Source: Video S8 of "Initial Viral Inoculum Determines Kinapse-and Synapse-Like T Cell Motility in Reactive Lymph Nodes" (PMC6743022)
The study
The authors transfer labelled T cells into C57BL/6 mice, inject low or high doses of the virus LCMV into the foot hock one day later, and film the draining popliteal lymph node by intravital two-photon microscopy.

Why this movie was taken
It separates the amount of a T cell's own antigen from total virus dose. Mice received a low dose of LCMV Clone 13 plus a high dose of Clone 13-A3, whose mutated gp33 epitope cannot activate P14 cells but which keeps the SMARTA epitope. Filmed 24 h after infection. Display colours: polyclonal control T cells white, P14 CD8+ T cells green, SMARTA CD4+ T cells blue, high endothelial venules (HEV, anti-PNAd antibody) orange. Single panel after a title card giving the colour key; empty arrowheads point to SMARTA cells chosen by the authors. Z-stacks (11–16 planes, 4 µm apart) every 20 s; clock in min:s, ending at 19:40. Scale bar 20 µm.

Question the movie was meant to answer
How does each of the three T cell populations move in this lymph node, and do they differ?

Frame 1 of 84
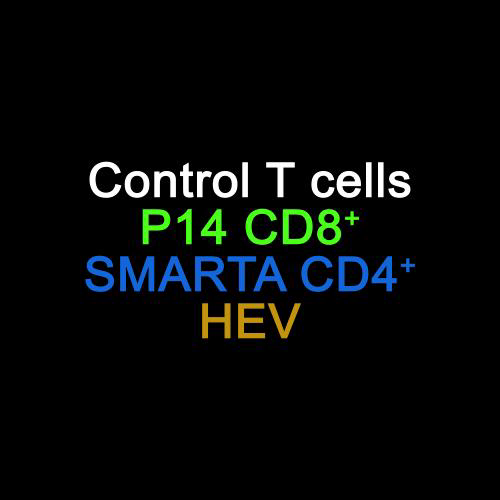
The draining popliteal lymph node is where naive T cells search for antigen. They enter across high endothelial venules, whose PNAd binds L-selectin, then crawl through the paracortex on a network of stromal fibres and dendritic cells. In uninfected nodes this crawl is fast (roughly 10–15 µm/min), amoeboid and frequently turning, driven partly by CCR7 sensing CCL21. When a T cell receptor recognises its peptide–MHC, calcium signalling and LFA-1 adhesion normally slow or arrest the cell against the presenting cell, for minutes to hours.

Three populations share this node 24 h after infection. P14 CD8+ cells recognise gp33 on MHC class I, which only the scarce Clone 13 supplies in a form they can use. SMARTA CD4+ cells recognise an LCMV glycoprotein epitope on MHC class II that both viruses carry, so their antigen should be plentiful. Polyclonal control cells are mostly not LCMV-specific and so report how the infected environment itself, including inflammation, affects motility. If antigen amount sets arrest, SMARTA cells should be the most restrained; if total virus dose does, P14 cells should be slowed too, and perhaps controls.

This opening frame only names the three populations and the venules. It shows no tissue, so the cells' state is still unknown.

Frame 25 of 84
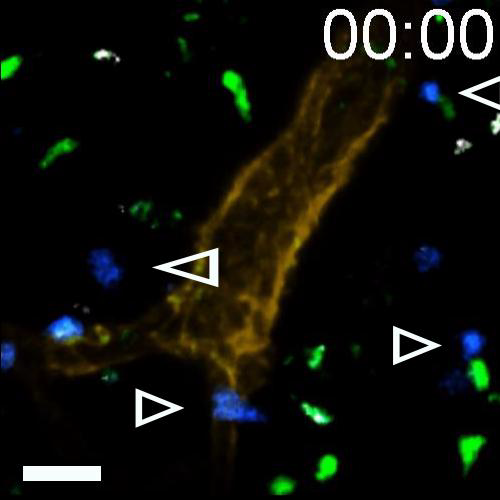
The T cells are now in view, in the paracortex around a branching high endothelial venule. PNAd outlines the venule walls, marking where naive lymphocytes enter from blood. The clock reads 00:00, so shape is the only clue to behaviour so far.

Several P14 cells are stretched to roughly 10–13 µm, the polarised form of a crawling lymphocyte, with actin pushing the front and myosin contracting the rear. Others are compact. Most SMARTA cells are rounded, about 6–9 µm across, as expected if receptor signalling has dismantled their polarity and anchored them to antigen-presenting cells. One beside a venule branch still has a pointed extension, so the population is not uniform. Control cells are few and small in view, too sparse to judge.

Two marked SMARTA cells abut P14 cells, perhaps sharing an unlabelled dendritic cell or merely passing. Roundness alone does not prove arrest, since crawling cells round up briefly between steps and optical sectioning can truncate them; displacement must decide.

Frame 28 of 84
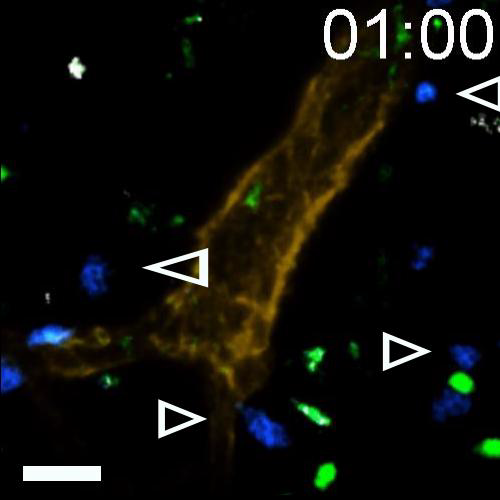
The populations begin to separate by displacement, though each is mixed. Among SMARTA cells, most stay within about 1–4 µm of where they began, changing outline without going far, which fits cells held by receptor and LFA-1 contacts with unseen presenting cells. The exception is the one with the pointed extension: it elongates and crawls roughly 10 µm off the venule branch, so it is not arrested, perhaps because it has not yet engaged antigen or has let go.

The fastest P14 cell, if followed correctly, runs about 25 µm in this minute to overlap the venule; the projection cannot say whether it passes over, under or inside. Another heads out of view. Several others barely move, two of them also carrying control-label signal, so their identity is uncertain. One control cell travels about 8 µm.

The P14 cell beside the upper marked SMARTA cell is gone within 20 s, favouring a chance passing. The other P14 cell slides between two SMARTA cells and remains nearby. One minute is too short to establish arrest.

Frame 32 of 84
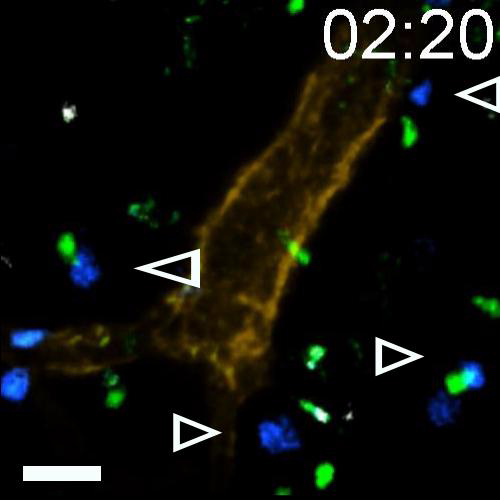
P14 and control cells keep searching while most SMARTA cells remain confined, now for over two minutes. The marked SMARTA cells shift only about 1–6 µm in 80 s, reshaping locally, as expected if receptor and LFA-1 contacts tether them to unseen presenting cells. The one that crawled off the venule's lower end has settled to under 3 µm/min, while another follows the side venule branch at about 4 µm/min.

One P14 cell appears at one end of the left marked SMARTA cell, slides along its flank and reaches the opposite end, covering roughly 12 µm in a minute. Another touches the uppermost SMARTA cell, then moves off. Such brief contacts suggest P14 cells pass without finding gp33. The P14 cell that entered the venule outline from the paracortex travels about 17 µm and now straddles the opposite wall. Since it came from outside, it is more likely passing above or below the vessel than leaving the blood. A control cell crawls about 12 µm, so the inflamed environment still permits migration.

P14 behaviour remains mixed: one stays beside the right SMARTA pair and another hardly moves, through antigen engagement, pausing or poor health.

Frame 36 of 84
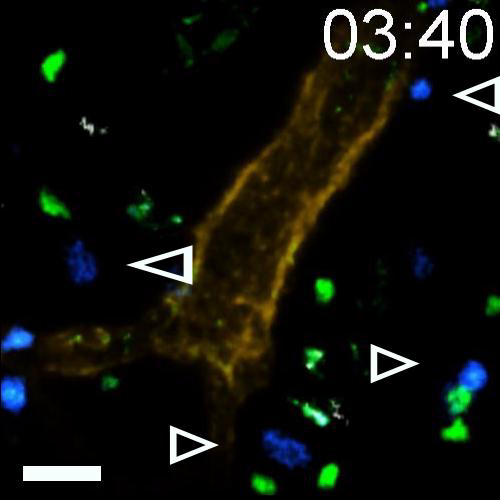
The contrast between confined SMARTA and mobile P14 cells is holding. Marked SMARTA cells shift only about 1–4 µm in 80 s; the one near the venule's lower end stretches to roughly 13 µm with little net travel, so slow cells still reshape, probably against unseen presenting cells. The SMARTA cell along the side venule branch has slowed to about 2 µm/min.

The P14 cell straddling the venule clears the wall within 20 s, trailing a short tail, then rounds up and nearly stops beside it. It has now crossed the whole vessel outline, paracortex to paracortex, in about two minutes. In another study T cells took about 1.5 min to cross the endothelium and 1.5 min more to cross the outer sheath (PMC9715433), so passage above or below fits better than wall crossing. Other P14 cells run at about 20 µm/min, and the one at the left SMARTA cell detaches and crawls away, supporting a passing contact.

The P14 cell at the right SMARTA pair instead slides around its neighbour without leaving, and a second arrives beside it. They may share a dendritic cell, but convergence could be chance. A control cell advances about 5 µm; controls remain too few to rank.

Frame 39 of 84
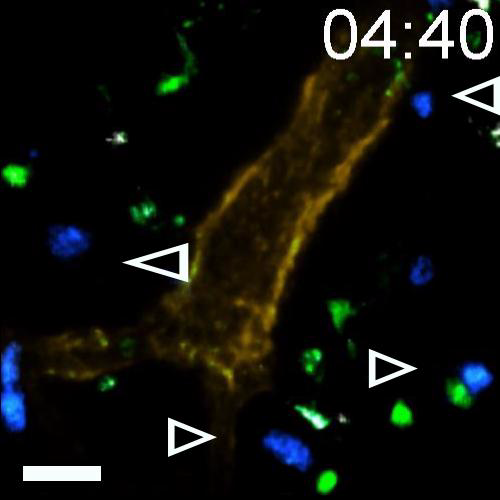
SMARTA cells still stay near their sites, as expected if antigen restrains them, while P14 cells cycle between running and pausing. The SMARTA cell near the venule's lower end moves under 1 µm in this minute. Restraint is looser elsewhere: the left marked cell shifts about 6 µm and becomes rounder, perhaps crawling over a presenting cell or being carried by one. The cell from the venule branch lengthens until it touches the SMARTA cell below, possibly at a shared dendritic cell.

The second P14 cell at the right SMARTA pair leaves, covering about 14 µm in 40 s before stalling, so its visit was probably a brief passing contact; the first P14 cell stays. The P14 cell that crossed the venule outline throws out pointed protrusions and moves off in the last 20 s, so its stop was a pause. Another runs at about 17 µm/min, trailing a long, thin tail.

One control cell advances about 8 µm. The speckled, double-labelled objects barely move and may be dying cells or engulfed label, so they are poor evidence for P14 arrest.

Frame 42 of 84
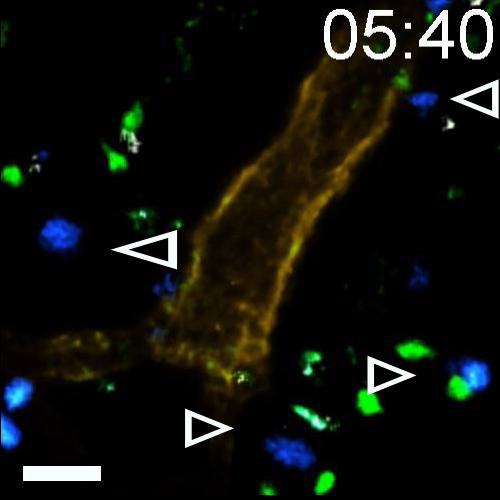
The populations still differ, as expected if antigen restrains SMARTA cells, although that restraint varies from cell to cell. The marked SMARTA cells shift only about 1–4 µm in this minute while changing outline. The two that touched near the venule branch pull apart within 40 s, and both move about 6–8 µm away from the branch. This weakens my idea of a stable shared dendritic cell and suggests brief or moving contacts.

P14 cells restart after pauses. The one that crossed the venule outline, if followed correctly, runs about 20 µm, and the one that stalled after leaving the SMARTA pair crawls another 9 µm. The long-tailed P14 cell slows from about 20 to 15 µm/min and comes up against a control cell, while another P14 cell appears alongside, probably from another depth. Yet the P14 cell at the right SMARTA cell stays put, as do two others, so scarce gp33 recognition remains possible.

A control cell apparently travels about 12 µm toward the upper marked SMARTA cell, again arguing against a general block on migration.

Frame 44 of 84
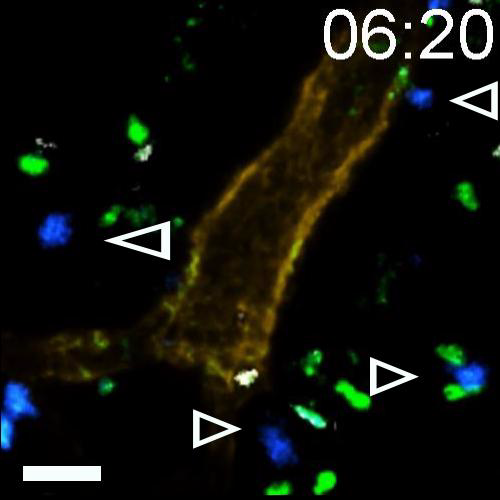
Three marked SMARTA cells move about 2 µm or less in 40 s; the lower one shifts 3–4 µm and narrows. This is now over six minutes of confinement, consistent with an antigen-supported tether that still permits reshaping. The two SMARTA cells below the venule branch regain contact as one extends toward the other, so their separation was temporary and revisiting a shared presenting cell becomes plausible again.

P14 cells are still searching. The one that had appeared beside the long-tailed cell covers about 15 µm, roughly 20 µm/min, dimming as it probably changes depth; the long-tailed cell itself rounds up and stays against its control neighbour, its run now a pause. Another P14 cell crawls about 9 µm to the right SMARTA cell, whose resident P14 cell flattens along the opposite flank. That persistent contact could mean rare gp33 recognition on a shared dendritic cell, but crowding or chance would look similar.

The control cell beside that paused P14 cell drifts about 4 µm. Another brightens below the venule, probably moving into the imaged depth; exit from the vessel cannot be inferred.

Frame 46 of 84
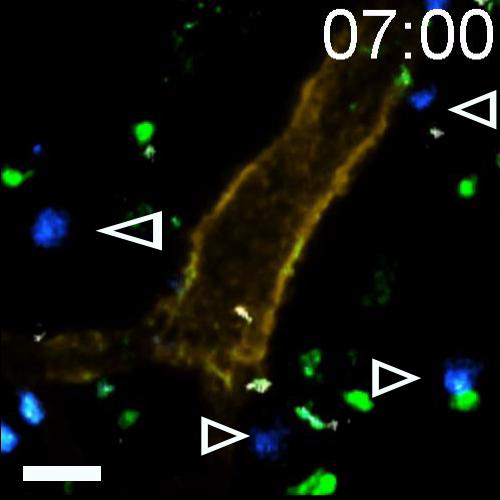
Antigen still appears to hold the marked SMARTA cells near their sites: the upper and left cells shift about 1 µm in 40 s, and the lower and right ones about 3 µm. The lower cell also rounds up and dims, perhaps moving in depth. The two SMARTA cells below the venule branch separate again within 20 s, so their contacts are brief and repeated rather than one stable cluster.

P14 cells are mostly in a slow phase. Several round up and move only about 2 µm, while one near the left edge crawls roughly 6 µm, trailing a short tail. At the right SMARTA cell, the visiting P14 cell slides over or behind it and is then lost from view, while a rounded P14 cell remains. The two cannot be told apart with certainty, so this weakens the evidence for a single long-term resident.

A control cell brightens in place within the venule outline. Staying there, it is not being carried by flow; it may be adherent, in the wall, or simply above or below the vessel.

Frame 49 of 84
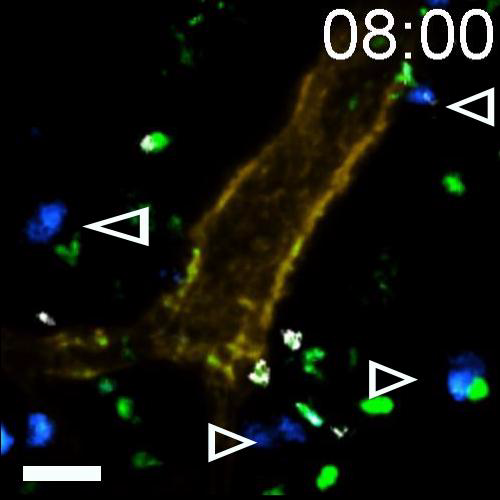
A control cell crawls out of the venule outline. It lies within it at 07:00, reaches the wall by 07:40 and is outside by 08:00, about 15 µm in at most a minute; the P14, control and venule images at 07:20 are repeats, so any pause there is not real. That is a crawling speed, not blood flow. In another study T cells took about 1.5 min each to cross the endothelium and the outer sheath (PMC9715433), so passage above or below the vessel fits at least as well as transmigration. Either way it migrates freely in the inflamed node. A second control cell stays just outside the venule's lower end.

Three marked SMARTA cells shift only about 1–2 µm, still consistent with antigen tethering. The lower one stretches and then shows two dim bodies, either an extended cell cut by sectioning or a second SMARTA cell arriving.

Most P14 cells creep just 3–5 µm. A newly visible one, with two protrusions, approaches the left SMARTA cell, while the one at the right SMARTA cell slides along its flank without leaving. The once long-tailed P14 cell presses closer to its control neighbour; they share no known antigen, so adjacency alone is weak evidence of recognition.

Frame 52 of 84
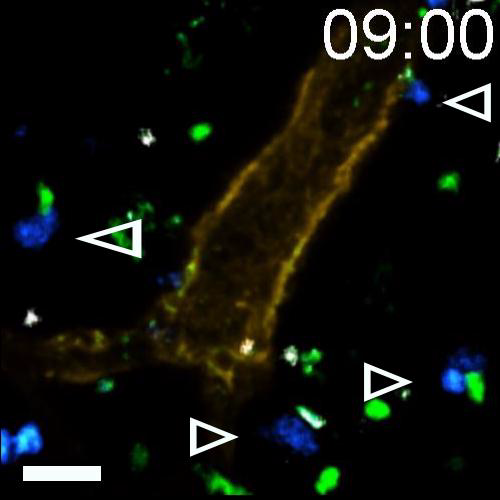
P14 cells keep sampling and leaving while marked SMARTA cells stay local. The P14 cell approaching the left SMARTA cell touches it, slides along its flank and emerges at the opposite end, about 15 µm in a minute, while that SMARTA cell shifts only about 3 µm. The P14 cell touching a control cell leaves at about 17 µm/min before slowing, so that contact was probably incidental. Another P14 cell stretches and crawls away from the venule branch. The P14 cell at the right SMARTA pair elongates but stays, and two others hardly move.

The lower SMARTA cell's two dim bodies become one broad body, favouring one extended cell retracting its rear. The pair below the branch touches again.

Two control cells pass each other at the venule wall. The one that had moved out of the outline stays outside, creeping about 4 µm beside a double-labelled object. The other, which had been waiting below the venule, crawls about 9 µm across the wall outline into it. Movement both ways within minutes suggests cells crawling over or under the vessel, though depth is not resolved.

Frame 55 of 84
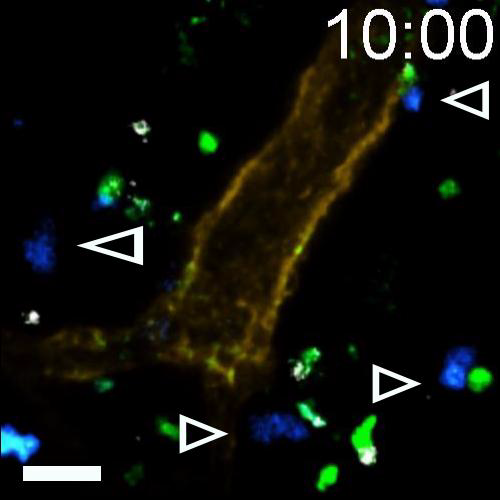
The marked SMARTA cells remain local, as expected if antigen holds them, but two look less restrained. The upper and right cells shift about 2 µm in this minute, while the left one lengthens and moves about 5 µm and the lower one stretches sideways by 4–5 µm, perhaps crawling along a presenting cell. A dim, unmarked SMARTA cell, if followed correctly, travels about 15 µm and meets a P14 cell, so plentiful antigen has not arrested all of them.

The P14 cell at the left SMARTA cell detaches within 20 s and is then lost from view, so that contact was a passing one. Another, if followed correctly, crawls about 5 and then 9 µm to meet the dim SMARTA cell, and one below the right SMARTA cell elongates as a control cell appears at its end. The resident P14 cell there rounds up and stays. P14 and control images at 09:40 repeat those at 09:20, so a pause between those times cannot be inferred.

The control cell that had crawled into the venule outline vanishes within 20 s; a depth change or entry into flow is possible. The other, outside the wall, creeps about 4 µm, so control motility is mixed too.

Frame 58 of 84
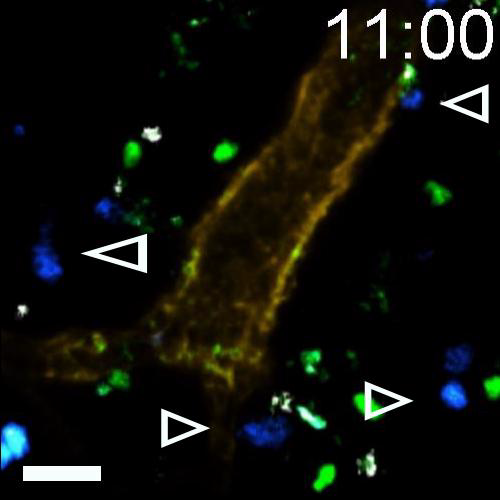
P14 cells break off contacts that had looked like candidates for recognition, while SMARTA cells stay local without freezing. The resident P14 cell at the right SMARTA cell stays rounded against it until at least 10:20, then is about 4–5 µm clear at 11:00. The two SMARTA cells there also separate. If it was one cell throughout, it had stayed in contact for about ten minutes, long enough for gp33 to have given a signal, but not a stable stop.

A P14 cell touching the dim SMARTA cell near the left edge also leaves, moving about 7 µm, while that SMARTA cell shifts only 2 µm. Another stretches away from its control neighbour, then runs about 7 µm. P14 cells and controls do not move at all from 10:20 to 10:40 because their images repeat, so this is not evidence of a synchronised pause.

The upper marked SMARTA cell barely moves. The left one creeps about 4 µm with a trailing tail, the right about 5 µm. The control cell outside the venule crawls about 9 µm past the double-labelled objects, while other controls move only 2–4 µm.

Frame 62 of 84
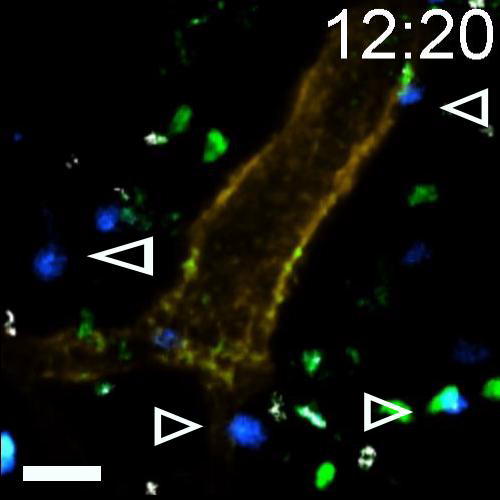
P14 cells keep crawling past other cells while the marked SMARTA cells stay in place, as expected if only SMARTA antigen is plentiful. The upper, left and right marked SMARTA cells shift about 1–3 µm in 80 s. The left one draws in much of its tail, and the lower one shifts about 5 µm and becomes compact, probably pulling in its extended end.

One P14 cell slides past a nearly stationary control cell, covering about 15 µm. Another stretches across the side venule branch and reaches its far side, about 16 µm, though it may pass above or below. At the right SMARTA cell, a new P14 cell appears by 11:40, probably from another depth, then slides down its flank and overlaps it.

The P14 cell that detached there stays at the field edge, moving only 1–2 µm, so it has not yet run off. A SMARTA cell brightens within the venule outline and lingers; its depth is unknown.

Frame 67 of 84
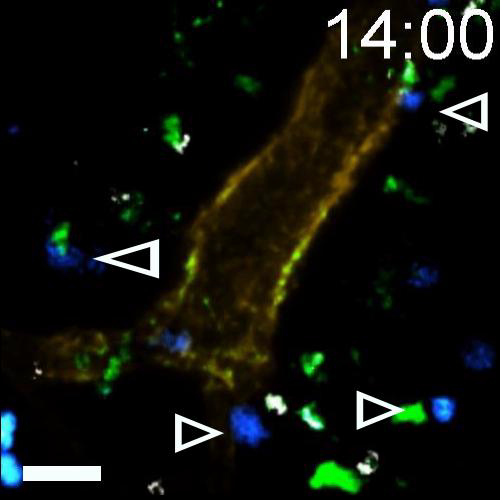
P14 cells keep visiting slow SMARTA cells, usually without staying. The P14 cell over the right SMARTA cell leaves at 12:40 and crawls steadily at about 20 µm/min past a control cell until it meets another P14 cell by 14:00. Another leaves the side venule branch at similar speed, reaches the left SMARTA cell at 13:00, slides across it and slows on its far side, too recently to call arrest.

Meanwhile that SMARTA cell flattens and shifts about 3 µm, while its dim, unmarked SMARTA neighbour crawls about 10 µm to meet it. Their convergence could reflect a shared presenting cell. The upper and lower marked SMARTA cells move only 1–2 µm and the right about 3 µm, consistent with a persisting antigen-supported tether. The SMARTA cell over the venule creeps about 2–3 µm, too slowly to be in free flow.

The P14 cell at the field edge leaves view within 40 s; already cut by the edge, it needed to move only a few micrometres, so renewed running is not shown. A control cell shifts about 6 µm against a P14 cell crawling past it.

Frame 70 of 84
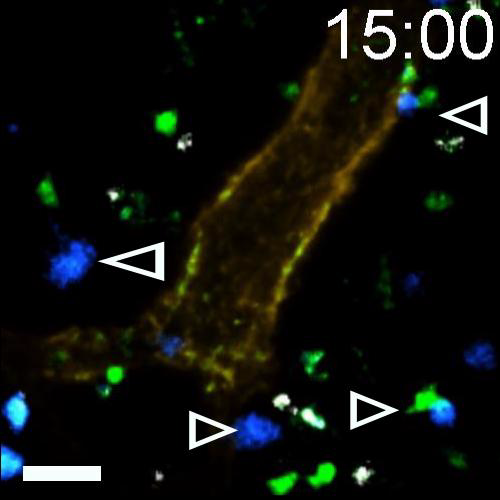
P14 cells again leave their contacts while SMARTA cells reshape in place. The P14 cell on the left SMARTA cell is clear by 14:20 and about 12 µm away by 14:40, so its slowing there was a pause. The two P14 cells that had met also part by 14:40. Another runs about 10–12 µm beside the venule, while the one at the side branch rounds up and shifts only about 2 µm, so the P14 population keeps cycling between crawling and pausing. P14 and control images at 15:00 repeat those at 14:40, so nothing can be said about them in the last 20 s.

The upper, lower and right marked SMARTA cells move only 1–2 µm, the lower one broadening. At the left site the dim SMARTA neighbour joins the marked cell: they overlap as one body that spreads to about twice a single cell's area by 15:00. Two SMARTA cells meeting may be drawn to one presenting cell, or simply have met.

New P14 contacts form at the upper and right SMARTA cells, too recently to suggest recognition. Trackable controls shift only about 2–4 µm, so slow movement is not exclusive to antigen-engaged cells.

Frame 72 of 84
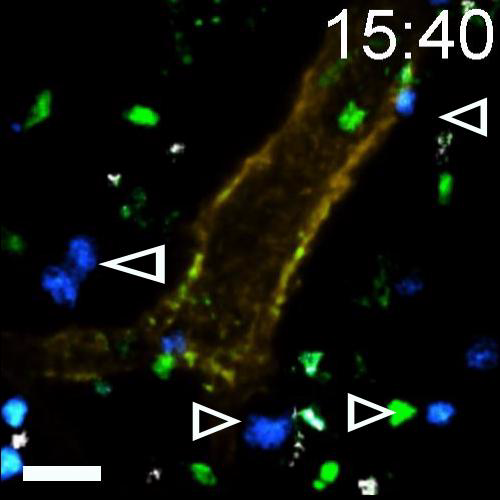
P14 cells enter another running phase while SMARTA cells hold position. One P14 cell below the venule covers about 20 µm, at most a minute's travel, as expected if few meet gp33. The one paused at the side branch crawls about 12 µm and stops against the SMARTA cell over the venule. At the right SMARTA cell, the P14 cell stretches, then breaks free, about 3 µm clear by 15:40. The P14 contact at the upper SMARTA cell ends too, and a P14 cell appears on its other side, then within the venule outline, perhaps the same cell passing over or under.

The upper and right SMARTA cells shift about 1 µm and the lower 3–4 µm. The left body resolves into two SMARTA cells roughly 9 µm apart, still touching, as expected from the neighbour that had joined the marked cell; division is therefore unlikely. They may share a presenting cell.

A control cell slides about 7 µm past a stationary SMARTA cell, again showing that migration remains permitted.

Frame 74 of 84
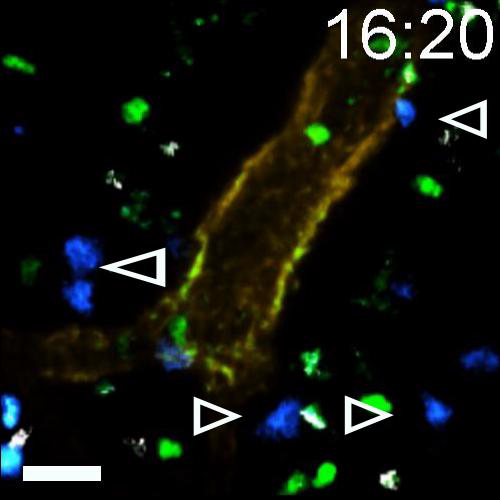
P14 cells keep searching past slow SMARTA cells. The P14 cell that had stopped against the SMARTA cell over the venule does not stay: it slides across it by 16:00 and reaches its opposite side, about 10 µm in 40 s, while that SMARTA cell shifts 3–4 µm. The P14 cell at the right SMARTA cell moves a further 7 µm off. Near the left edge another runs at about 20 µm/min. One within the venule outline bends, then rounds up and slows after about 9 µm, a crawl rather than flow, at unknown depth.

The right SMARTA cell moves about 1 µm and the upper about 3 µm. The lower one stretches about 5 µm toward a double-labelled object, trailing a tail, so whatever holds it permits local crawling. At the left site one SMARTA cell stays while the other swings about 5 µm and nearly separates, so their contact is loose.

One control cell moves about 6 µm and a dim one perhaps 9 µm; others hardly move.

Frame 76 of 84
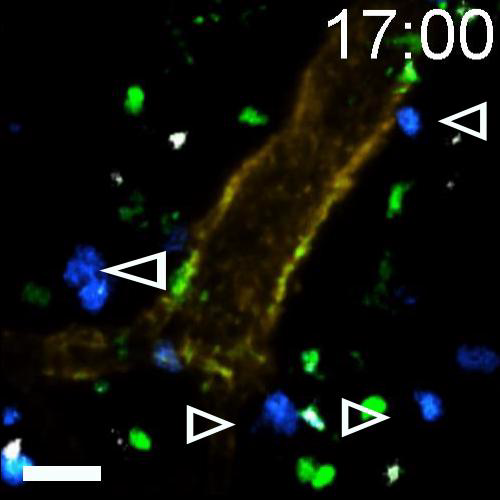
P14 cells are running again while SMARTA cells stay local, consistent with antigen restraint. The P14 cell that had slid across the SMARTA cell over the venule now leaves it, stretching along the wall about 13 µm away, while that SMARTA cell shifts only 2 µm; their contact was another passing one. The P14 cell that had rounded up within the venule outline disappears, and one appears outside the nearby wall about 17 µm away. If it is the same cell, that distance in 20–40 s is fast for squeezing through a vessel wall, favouring passage above or below. P14 and control images at 16:40 repeat those at 16:20, so exact speeds are uncertain.

The upper, lower and right marked SMARTA cells move just 2–3 µm. At the left site, the two SMARTA cells rejoin broadly. They may be returning to a shared presenting cell, though mutual adhesion or chance would look the same.

Two P14 cells below press together, too recently to interpret. Trackable controls shift only 2–3 µm.

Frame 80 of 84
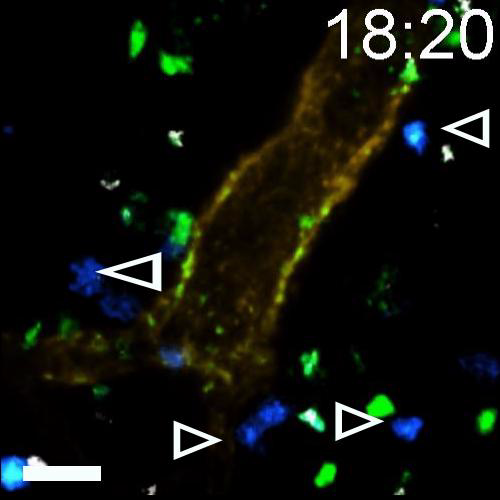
Some SMARTA cells now move more freely, perhaps as antigen contacts loosen, while P14 cells keep running. The right marked SMARTA cell holds still until 17:40, then elongates and crawls about 7 µm in 40 s, ending close to a P14 cell; it may be releasing or repositioning on its presenting cell. The lower one stretches to roughly 14–16 µm, and the upper shifts about 4 µm. At the left site the two SMARTA cells separate by about 11 µm and dim, so their contact is again temporary.

Two P14 cells left of the venule crawl about 15 and 24 µm. Another covers about 15 µm in 40 s to reach the venule wall, then mostly fades there, probably passing above or below. The P14 cell on the opposite wall instead lingers for a minute over a dim SMARTA cell, too briefly to call recognition. Of the two pressed-together P14 cells, one shrinks from view.

One control slides about 7 µm along a SMARTA cell; others creep.

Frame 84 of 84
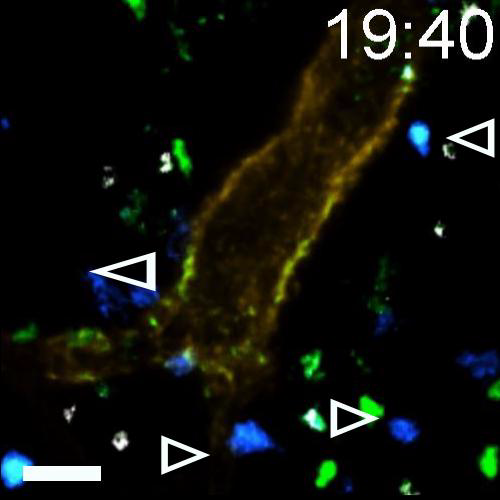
SMARTA cells stay local to the end, consistent with antigen still engaging them. The right one shifts only 1 µm in 80 s, so its earlier crawl was probably repositioning rather than release. The stretched lower cell retracts into a compact body, moving about 5 µm, and the upper one shifts about 2 µm. At the left site both SMARTA cells move about 5–9 µm and meet again by 19:00, supporting repeated contacts.

The P14 cell at the venule wall leaves its dim SMARTA neighbour, covering about 18 µm, mostly after 19:00. The one at the right SMARTA cell slides 2–3 µm but remains close, and one below hardly moves, as it has throughout. One control crawls about 7 µm; others creep or enter the imaged depth.

Overall, P14 cells alternate runs and pauses, most marked SMARTA cells stay confined while reshaping, and the few controls vary. This favours own-antigen supply over total virus dose, but CD4–CD8 differences and author-selected cells limit the inference.

